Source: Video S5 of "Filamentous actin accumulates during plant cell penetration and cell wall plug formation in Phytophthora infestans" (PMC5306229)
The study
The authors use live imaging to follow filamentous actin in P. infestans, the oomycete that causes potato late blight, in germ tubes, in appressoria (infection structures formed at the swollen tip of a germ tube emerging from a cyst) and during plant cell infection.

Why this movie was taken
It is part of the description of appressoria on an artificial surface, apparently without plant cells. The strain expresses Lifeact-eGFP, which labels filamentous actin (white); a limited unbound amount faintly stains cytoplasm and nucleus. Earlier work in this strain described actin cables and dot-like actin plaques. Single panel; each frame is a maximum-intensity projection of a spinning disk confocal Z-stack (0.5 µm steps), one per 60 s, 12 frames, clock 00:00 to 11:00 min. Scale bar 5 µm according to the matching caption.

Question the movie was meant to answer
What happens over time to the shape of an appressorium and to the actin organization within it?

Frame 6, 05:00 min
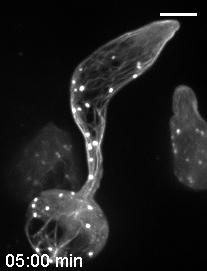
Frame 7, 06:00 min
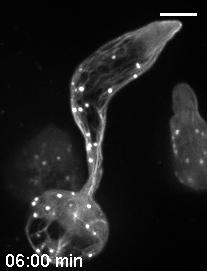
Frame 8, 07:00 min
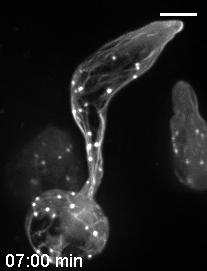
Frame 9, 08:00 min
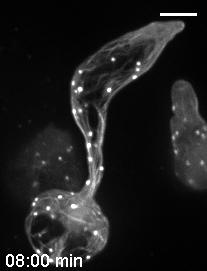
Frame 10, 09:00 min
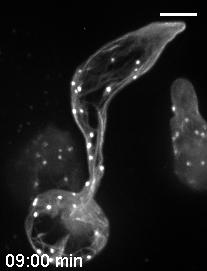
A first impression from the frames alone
One small site in the cyst may organize successive actin structures for about six minutes. The notes treated the patch (05:00), star (06:00), bent bundle (07:00), thread (08:00) and bar (09:00-11:00) as separate short-lived arrays. Compared across the close-ups, all form at or through nearly the same spot, within roughly 0.5 µm, while nearby cables and strands rearrange every minute. Seen: the repeated location and the change from patch to star to bar. Inference: a lasting structure there may nucleate or gather filaments, such as the nucleus or its microtubule-organizing centre, an organelle, or a junction of cytoplasmic strands. The star and bar border smooth hazy cytoplasm that could contain the nucleus, since unbound Lifeact-eGFP faintly stains nuclei, but no nucleus can be identified. A star in the cyst is also far from the pressing tip where actin asters are known in this organism.

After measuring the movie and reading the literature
A brief actin star, then a cable
In the one germinated spore that could be followed, a bright actin focus stayed at one spot for about two minutes and a straight actin cable then appeared about half a micrometre away; whether one structure organizes both could not be tested.

What could not be tested comes first. The movie is a projection at one frame per minute with no nuclear marker, so neither depth, nor filament identity, nor a nucleus can be checked, and only one cyst in the paper's movies is suitable (1 event, 1 cyst). No null allowing cables to persist was run.

The cyst is losing cytoplasm: its dark vacuolar area roughly doubles, from 12 to 26 µm² in 11 min. In the hazy wedge below the germ tube a patch, star, V, thread and bar appear in turn. After drift correction, a blind search finds one centre with a bright peak within 0.49 µm in 7 of 7 frames from 05:00 to 11:00, and 0 of 1000 independent redraws matched. A persisting cable would also pass this test, and the same statistic finds persistent centres, probably plaques, in another movie.

Several measurements weaken the single-site idea. Signal at the fixed spot is strong in only 3 of 7 frames (05:00-07:00); the bar lies 0.5-0.7 µm away, and the net shift is almost 1 µm. The contrast with restless neighbours fails: three of four other regions keep their pattern better than the site (0.54-0.61 against 0.36; the fourth is 0.23). Ridges recur that closely over 7.5-32% of the cyst interior. One measurement favours a lasting site: weaker peaks lie near it at 00:00 and 01:00.

The star's centre has the width and brightness of a plaque, and one arm runs to a plaque; the next thread lies near the same line. I favour a transient plaque or small aster on a cable junction followed by a cable close by (about 50%). Against this, the star has more than two arms, plaques are described elsewhere as long-lived (title only), the bar does not turn steadily (20°, 6°, -4°, 12°), and its signal dips at 09:00. A lasting organizer and chance crossing in projection are each about 20%. Cause and mechanism are untested.

The source paper uses this movie only for the outgrowth and describes asters only at contact points. Figures 1 and 3-8 were opened; Fig. 6 shows a vacuolated cyst without a star. The nearest paper opened, PMC9187236, provokes asters anywhere by laser in the same marker line, so a star away from the tip is a known capability. What is left as new is one unprovoked star in one cyst: a single-cell lead of low interest.

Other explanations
1. Lasting organizing structure (nucleus, its microtubule-organizing centre, organelle, strand junction): about 20%. For: co-location in 7 of 7 frames, 0 of 1000 random matches; weak peaks near the site at f1-f2; smooth haze below star and bar. Against: strong signal at the fixed spot in only 3 of 7 frames; net shift 0.98 µm; no nuclear outline. Untested: any marker or depth.

2. Unrelated cables crossing in projection in a narrow wedge: about 20%. For: maximum projection; ridges recur over 7.5-32% of the interior; bar angle and signal fluctuate. Against: f7 centre (243) is much brighter than most non-plaque peaks (about 130-170).

3. True aster responding to local stress: about 9%. For: laser ablation gives asters at and far from the tip (PMC9187236). Against: those form in about 15 s and dissolve in about 29 s, this focus spans at least 2 min; no stimulus is known and coverslip contact cannot be seen.

4. Drift, display or compression artefact: about 1%.

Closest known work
Nearest: PMC9187236 (opened, passages). Same marker line; asters at contact, and wherever an ablation laser is aimed, on plaques or plaque-free regions, at or far from the tip, then disappearing. Same: actin stars away from the tip are possible. Differs: induced, 15 s assembly and 29 s disassembly; no cyst-interior star or star-to-bar change in the passages read. Left as new: one unprovoked star-like focus in one cyst, followed by a bar nearby.

PMC5306229 (source, opened in part): same strain; aster at the appressorium contact point over 15 min in Video S3. Differs: larger, at the tip, contact-linked.

Meijer et al. 2014, Cellular Microbiology (not opened; title seen in the a check reference list, 'rapidly reorganizing cables and immobile, long-lived plaques'): cable rearrangement is known. Long-lived plaques there speak against a transient plaque here.

PMC5316839 (abstract only): vortices, stars and asters interconvert in HeLa cortex. PMC5409535 (abstract only): actin aster in yeast fusion; different process.

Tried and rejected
Phase correlation including the clock gave a false zero drift and was replaced. Ridge-segment labelling was too fragmented by plaque masking and edge ridges. Ridge recurrence was not discriminating. Texture and haze maps did not outline a nucleus. The first MOESM5 run returned no peaks because of a wrong region and cut-off; the rerun found persistent centres there (radius 2.0-2.2 px in most windows), probably plaques, so it is not a control and shows the statistic is not specific. The Video S3 aster control passed (2.2 px) but with 3-9 peaks per frame in a small window, so it is weak. With relative thresholds the main site was best in f6-12 (2.8 px at (73,213)), against 5.8 px for f1-7 and 7.6 px for f3-9; the centre is 1-2 px from the first search's.

